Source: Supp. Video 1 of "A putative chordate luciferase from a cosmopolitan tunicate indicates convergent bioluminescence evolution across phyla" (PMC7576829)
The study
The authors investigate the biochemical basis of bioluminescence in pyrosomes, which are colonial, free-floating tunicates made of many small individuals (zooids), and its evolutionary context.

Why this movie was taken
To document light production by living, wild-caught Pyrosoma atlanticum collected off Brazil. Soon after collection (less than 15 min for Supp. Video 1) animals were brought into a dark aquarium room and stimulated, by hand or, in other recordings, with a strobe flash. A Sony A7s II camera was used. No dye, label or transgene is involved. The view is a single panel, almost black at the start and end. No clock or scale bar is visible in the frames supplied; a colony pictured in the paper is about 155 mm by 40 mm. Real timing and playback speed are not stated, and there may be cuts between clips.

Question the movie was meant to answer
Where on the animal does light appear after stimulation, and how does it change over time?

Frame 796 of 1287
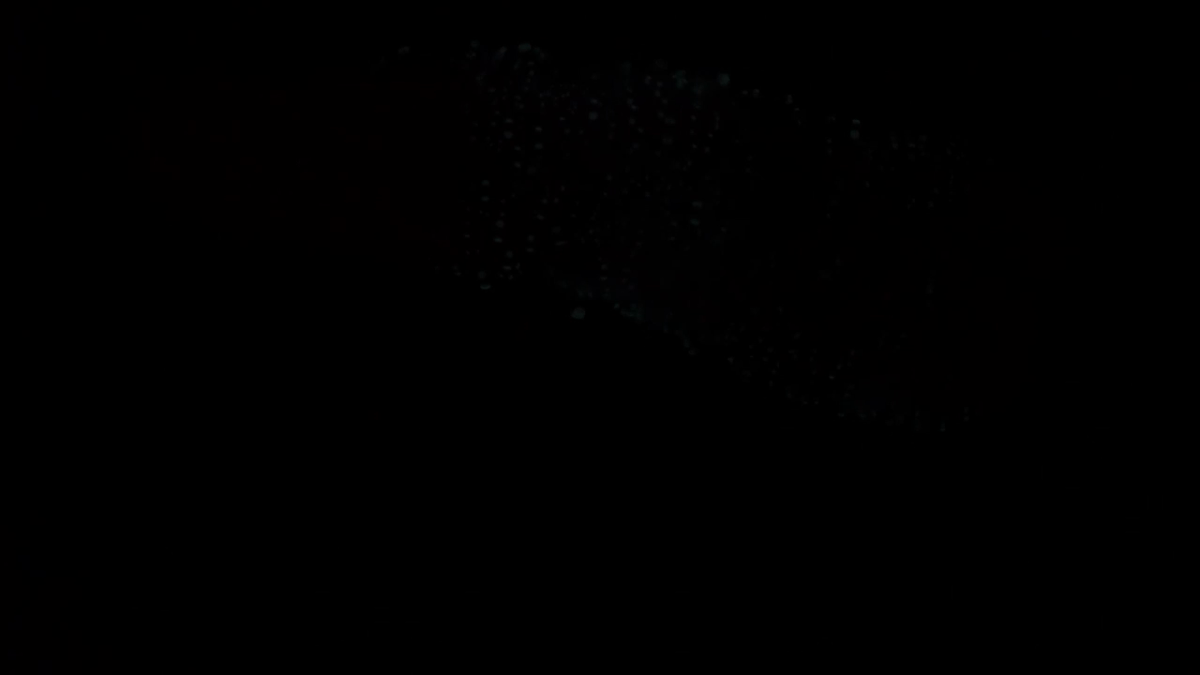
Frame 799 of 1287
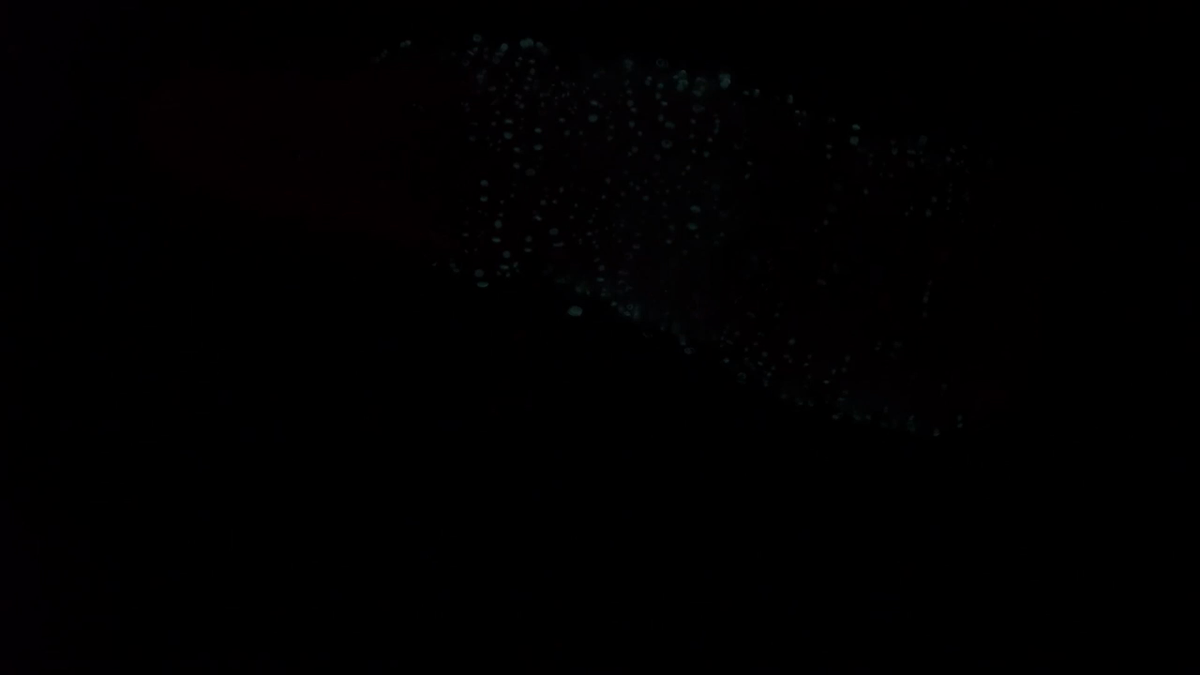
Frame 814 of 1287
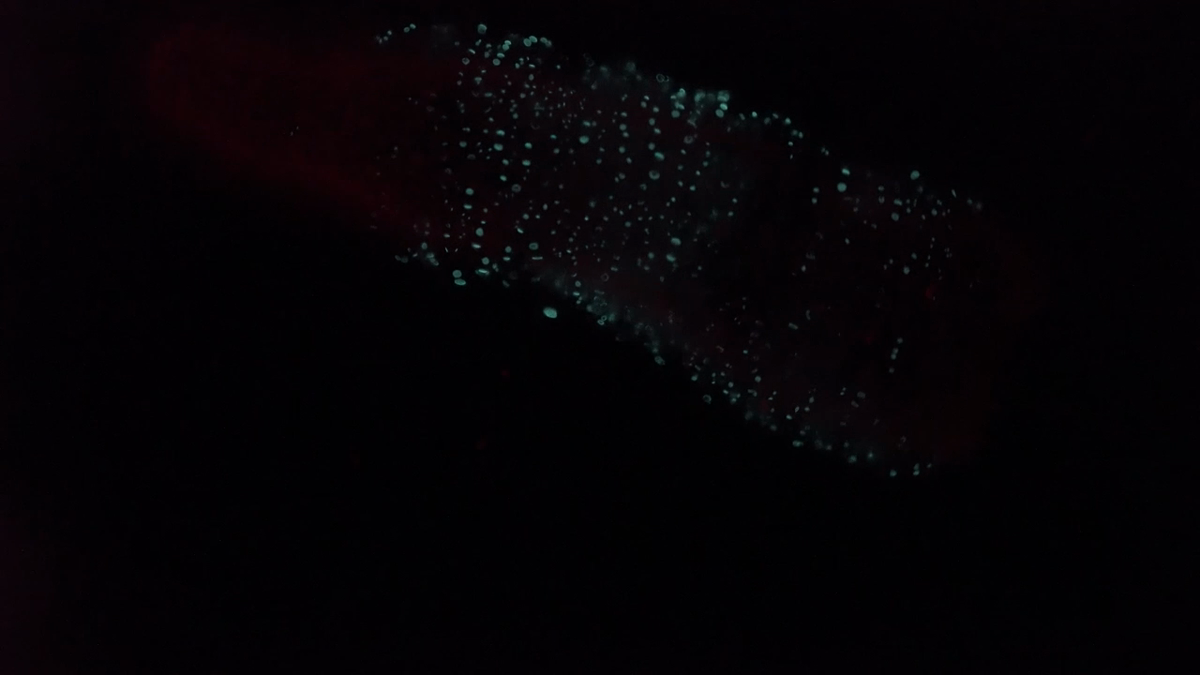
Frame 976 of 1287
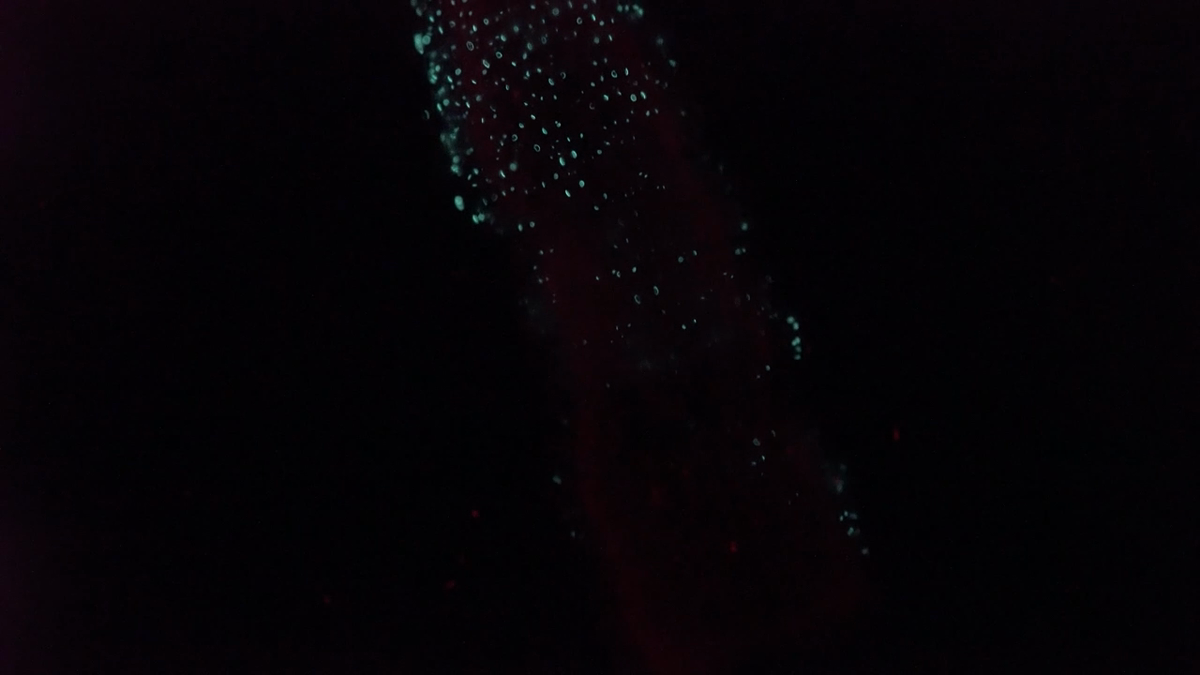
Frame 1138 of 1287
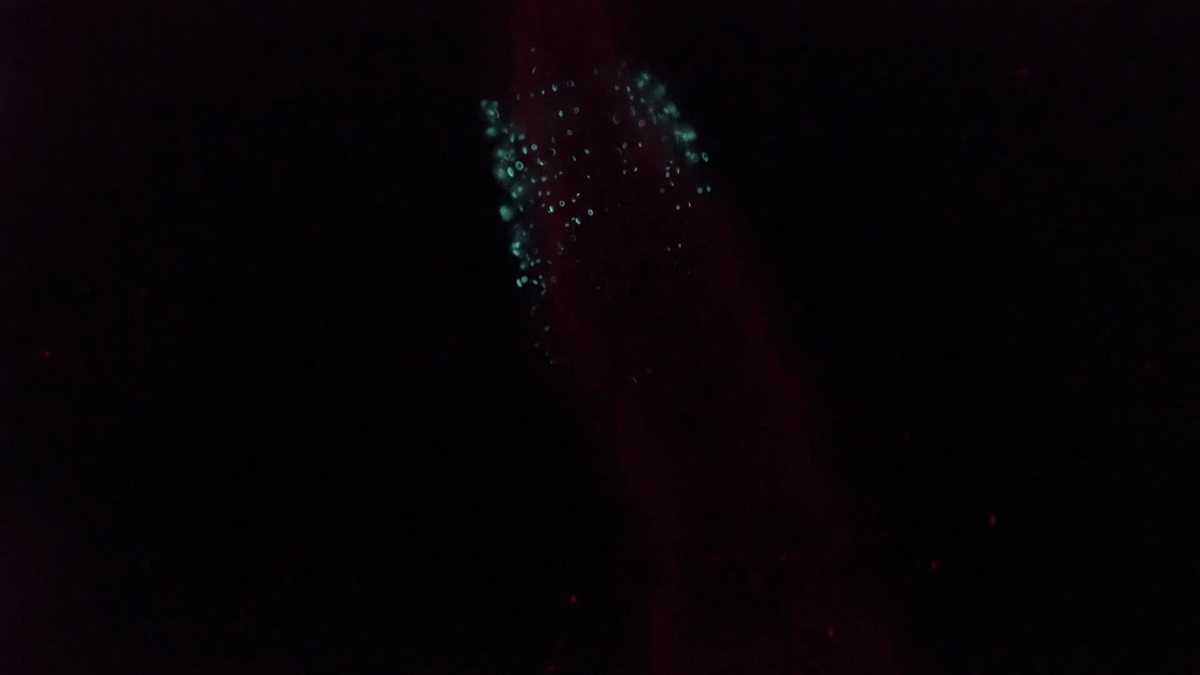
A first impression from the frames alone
Luminous band travels along the colony with both a leading and a trailing edge. Seen: lit organs reach farther toward the tapered end with time (814-877, and again when that end drifts back into view by 1132-1169). Organs toward the blunt end go dark first, and the darkened stretch grows through 913-1138. Dark zooids beside glowing ones are not seen to relight. This colony relit nearly all its darkened organs in the third clip, so the zooids can respond again. Inference: limited glow time plus a temporary refractory or raised-threshold state would give a one-way band. A hand moving along the tube, a weak relay signal or a one-off stimulus could give the same pattern.

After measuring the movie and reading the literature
Glow dies progressively toward a pyrosome colony's tip
In one glowing pyrosome colony the lights went out in order from the open end toward the closed tip, and on most of the visible surface the organs nearer the tip stayed lit longer, so the dark edge is not simply a delayed copy of the lit edge.

A pyrosome is a tube of many small animals, each with paired light organs. The first reader saw a luminous band travel toward the tapered end with both edges moving, and proposed a limited glow plus a refractory state.

The test that would settle the cause, a known stimulus with the handler visible, cannot be run on this movie. All counts below come from one event in one colony.

The trailing edge is real. After registering the drifting colony on its own organs, off-time at 524 sites rises toward the tip (rho 0.79; 0.76-0.78 at other thresholds). It is weaker on one flank (0.39) and among blunt-end tracks (0.22).

The leading edge is only partly as described. The lit limit advances from 222 to 269 px while the tip is in view (frames 811-829), then follows the picture border. It is near 429 px when the tip region returns at 1105 and then stands still, about a tenth of the body length short of the tip; the last band fades in place.

If every organ glowed for a set time, the dark edge would be a delayed copy of the lit edge. Among 94 organs lighting in the same window, lag rises toward the tip (rho 0.75): 30 of 39 tipward organs, but 0 of 27 near the open end, lasted at least 200 frames. Brightness, stricter darkness before onset and leaving the view do not remove this. Against it, one flank shows no relation (29 organs, rho -0.12), and the most apical organs entered view already lit, so their lags are uninformative. The simple copy model fails on two of three sectors.

A refractory state is not needed for a front that stops. In clip 4, 6 of 15 relight candidates were inspected and none convinced. In another movie, Supp. Video 3, 82 of 1001 sites went dark and lit again, so darkened organs can relight, though a short refractory time remains possible. There, after a flash, extinction is weakly ordered along the image (rho 0.25).

I infer unequal drive, from neighbours' light or a hand; the side difference leans toward local handling, but nothing separates them. The Pyrosomella movie goes dark row by row by eye only.

The paper names the travelling wave and cites this kind of video but I found no extinction order or glow duration there. Older physiology was not accessible. This is a modest addition.

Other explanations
Overlapping, need not sum to 1.
1. Delayed onset plus fixed glow time. For: apical organs (s>300) did light after frame 829; the flank with rho -0.12 (29 organs) does not contradict it. Against: 0 of 27 vs 30 of 39 organs with lag >=200 frames. Sole cause 0.1; contributor for the most apical organs, likely.
2. Refractory or raised threshold state. For: none of 6 inspected candidates relit convincingly in clip 4. Against: not needed, because the front stops and the band fades in place. In Supp. Video 3, 82 of 1001 sites (strict criterion) went dark for at least 15 frames (median 54, maximum 106) and then lit again, some in patches beside lit organs; neither flash schedule nor stimulus in that stretch is known. A short refractory time is not excluded. 0.1.
3. Handler pressing or moving nearer the tip, or an uneven one-off stimulus. For: hand-stimulated compilation, side difference. Against: no hand visible although the body's faint red is; darkness prevents exclusion. 0.4.
4. Fixed anatomical gradient in glow duration. For: graded lag on two sectors. Against: weak order in Supp. Video 3 (rho 0.25) and clip 3 (rho 0.20), and the flank with none; but colony orientation in Video 3 is unknown. 0.2.
5. Camera or drift artefact. True for the apparent front at 880-1060. Not for the trailing edge, whose darkened stretch was in view while it darkened. 0.05 for the trailing edge.

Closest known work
Nearest opened: PMC7576829, the source. Same: a light wave along the colony, cited to Supp. Videos 1 and 2. Left as new: order of extinction, front stopping short of the tip, and unequal glow time on two of three sectors, in one event.
PMC13245900 (opened by keyword): sea pen Pennatula, touch-evoked waves of flashes along a colony by a nerve net. Same: moving luminous band; differs: animal, mechanism, no position-dependent glow time in passages read.
PMC4632506 (opened by keyword): tunicate review, quotes Huxley's waxing and waning light; nothing on extinction order.
PMC10533100 (not opened): sea pen luminescence control.
The classic pyrosome physiology behind the cited speed was not found in the open collection and may already describe this.

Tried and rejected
Linked tracks were fragmentary (off-s rho 0.51); replaced by fixed registered sites (0.79). First Supp. Video 3 analysis spoiled by bright flash frames; redone from frame 16. A looser relight count there (136 of 1000) was replaced by a strict one (82 of 1001). Clip 1 and clip 3 fronts were measured only by image row (rho about -0.23) and are cut before extinction, so they cannot pair on with off. Whether clips 1, 3 and 4 show the same colony is unproven, so relighting in clip 3 was not used. No speed in mm/s was computed.

